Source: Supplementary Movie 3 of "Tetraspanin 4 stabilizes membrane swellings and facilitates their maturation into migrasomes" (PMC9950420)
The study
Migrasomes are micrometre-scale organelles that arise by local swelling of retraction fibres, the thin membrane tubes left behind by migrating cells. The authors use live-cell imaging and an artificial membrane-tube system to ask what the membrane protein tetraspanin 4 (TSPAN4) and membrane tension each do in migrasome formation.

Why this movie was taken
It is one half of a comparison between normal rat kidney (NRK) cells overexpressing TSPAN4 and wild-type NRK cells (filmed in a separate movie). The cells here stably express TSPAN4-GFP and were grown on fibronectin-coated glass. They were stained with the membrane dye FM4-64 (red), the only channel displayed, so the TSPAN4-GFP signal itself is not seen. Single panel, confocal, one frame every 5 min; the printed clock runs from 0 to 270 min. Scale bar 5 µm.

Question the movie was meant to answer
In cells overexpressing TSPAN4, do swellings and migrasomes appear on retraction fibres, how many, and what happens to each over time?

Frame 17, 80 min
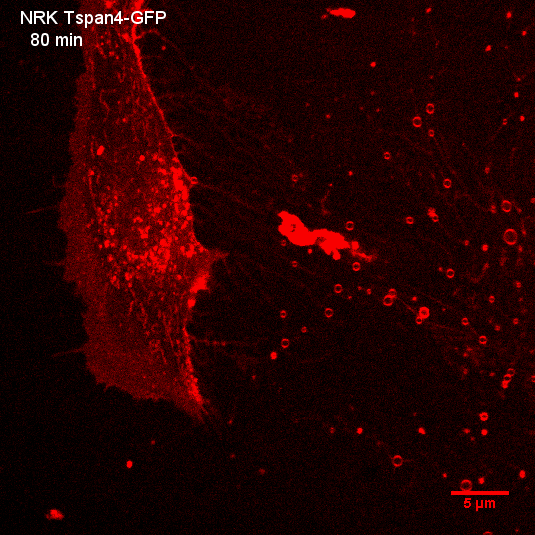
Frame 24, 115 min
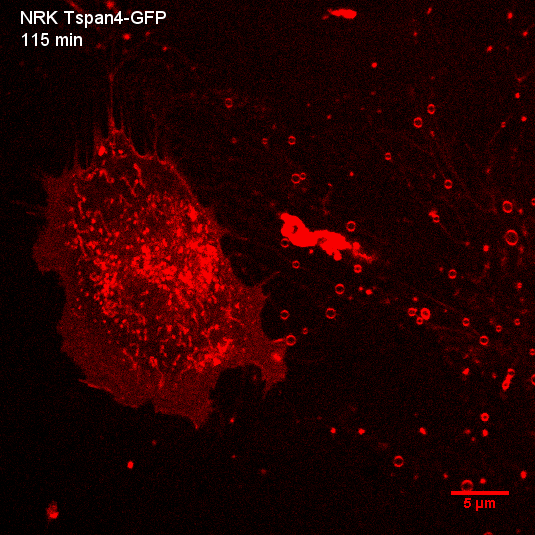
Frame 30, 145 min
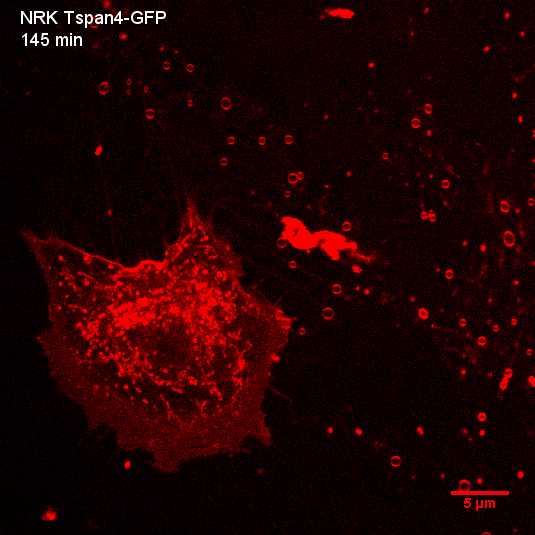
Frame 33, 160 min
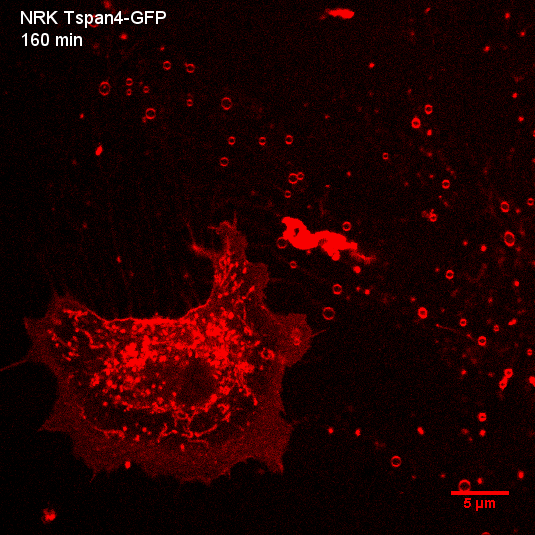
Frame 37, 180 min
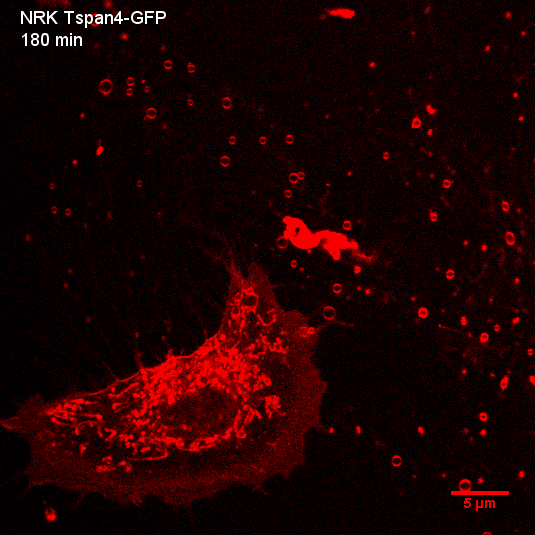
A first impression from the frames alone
Hollow migrasomes switch abruptly to bright, filled or irregular bodies while neighbours stay hollow. Seen: a ring clear at 50-60 min is a filled spot by 75 min while its sibling a micrometre or so away stays hollow; a ring at the far end of the old tail site is replaced by a brighter irregular body between 205 and 215 min; another near it changes similarly by 270 min. The early case shows long dye exposure is not required. Established: FM4-64 brightens in membrane and reaches internal membrane only if the barrier is crossed. Inference: an all-or-none leak exposing internal vesicles, or collapse of the shell; a simple collapse should conserve total signal, so an increase would favour dye entry. Saturation and light damage are not excluded.

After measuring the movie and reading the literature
Some old migrasomes suddenly become bright solid bodies
In one film of a rat kidney cell, 19 of 42 followed hollow bubbles left behind by migrating cells turned into compact bright bodies after roughly half an hour to three and a half hours, 12 of them clearly within a single five-minute interval, while 13 others stayed hollow; whether this is leak, collapse or light damage was not tested.

The tests that would prove a leak (lumen marker, impermeant dye, varied light, unsaturated volumes) do not exist in these movies, and the one available test, total signal, came out mostly against dye entry. What follows is therefore firm on the event and weak on its cause.

Migrasomes behind the NRK TSPAN4-GFP cell appear as hollow dye-stained rings. Of 42 followed, 19 became filled or irregular, 13 stayed hollow and 10 did something else. Twelve of the 19 changed clearly within one 5-min interval; five took longer and two could not be resolved. The centre-to-rim ratio rose by a median of 0.67, against a 95th percentile of 0.11 in unswitched rings. Neighbours stayed hollow in the same frames, so focus and display scaling do not explain it. The reader's three examples are correct.

Filling goes with shrinkage or crumpling, so collapse is part of it. Raw signal was about conserved (median ratio 1.11 in 17 events): four exceeded the range of unswitched rings and four fell below it. Clipping makes the filled values lower bounds and one optical slice cannot measure the whole body, so leak is neither shown nor excluded.

Two-colour Movie 1 gives a hint. One round migrasome crumpled while FM4-64 about doubled and GFP fell by 85%. A branched fibre tree gained FM4-64 two- to threefold and lost more than a third to two thirds of its GFP, while a neighbouring fibre was unchanged. But this is rare: 2 of 159 GFP blobs and one tree. The tree had lost GFP at one node earlier without dye gain, its segmented width narrowed, and 12 of 14 abrupt GFP losses had no dye gain. Quenching by dye reaching the inner face is possible but untested.

Wild-type NRK rings did the same in 2 of 4. In wild-type MGC803, 2 of 12 filled, 1 crumpled, 5 thickened gradually and 4 stayed hollow. TSPAN4 overexpression is thus not required, but the abrupt form is not general. Knockout cells had too few rings.

The rate rose about fivefold through the movie. Age and accumulated light rise together, so photodamage remains a serious possibility.

Fig. 1, Fig. S1 and Fig. S4 show growth, shrinkage and counts, not late filling; the review file mentions collapse of premature migrasomes only. The nearest paper opened, PMC7617726, already states that migrasomes rupture after hours. What remains new is a count and timing of how this ending looks in FM4-64; the 2015 discovery paper could not be checked.

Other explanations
1. Collapse alone: fits conserved signal in most of 17 events and gathering of membrane into one optical plane. Against: L2 and L6 about double or more (clipped, so lower bounds); Movie 1 tree brightens. About 0.45 for most events.
2. Light or dye damage as trigger: rate rises about fivefold, five events in the last five frames. Against it as sole cause: first event at 70 min, equally exposed neighbours stay hollow. Age and dose are collinear and dose was not varied. About 0.5 as a major contributor; compatible with 1 or leak.
3. Debris landing or fusion: possible for R6 and part of L2; most bodies replace the ring exactly. About 0.05.
4. Focus, registration or saturation: neighbours are stable in the same frames; clipping may hide a small remaining lumen. Below 0.05 for the step itself.
5. Gradual wall thickening: real, seen in R2, R10 and in 5 of 12 MGC803 rings; argues against a universal all-or-none switch.

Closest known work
Nearest opened: PMC7617726 (review, passages): migrasomes stay intact up to several hours, then rupture and release content. Same endpoint and time scale. Left as new: a per-ring count and timing of the FM4-64 hollow-to-solid change. PMC9023195 (review, passages): NRK migrasome lifespan 200-400 min, rupture; no per-object switch. PMC11081009 (opened in full): degradation or leakage proposed; no imaging. PMC11103717 (protocol, passages): lists dye endocytosis, toxicity and bleaching as limits; no filling. PMC9786993 (abstract only): rupturing or leaking. PMC4650581, the discovery paper, was not available, so its leak data are unchecked and may contain the same event. A search for FM4-64 quenching of GFP found nothing relevant.

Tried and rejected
Total signal as the decider between leak and collapse: inconclusive and on the raw data closer to collapse. The automatic switch caller gave false hits where the cell covered the site (L5 f19, L14 f12, L15 f21); later traces were used. The first Movie 1 pixel search was nonspecific (18 regions with FM gain, 241 with GFP loss and no FM gain). A per-blob repeat gave 14 GFP losses in 159, only 2 with FM gain. First MGC803 tracking missed its targets and was redone. Tree length by segmentation was unstable between frames (45-160 pixels). Age and light dose could not be separated.

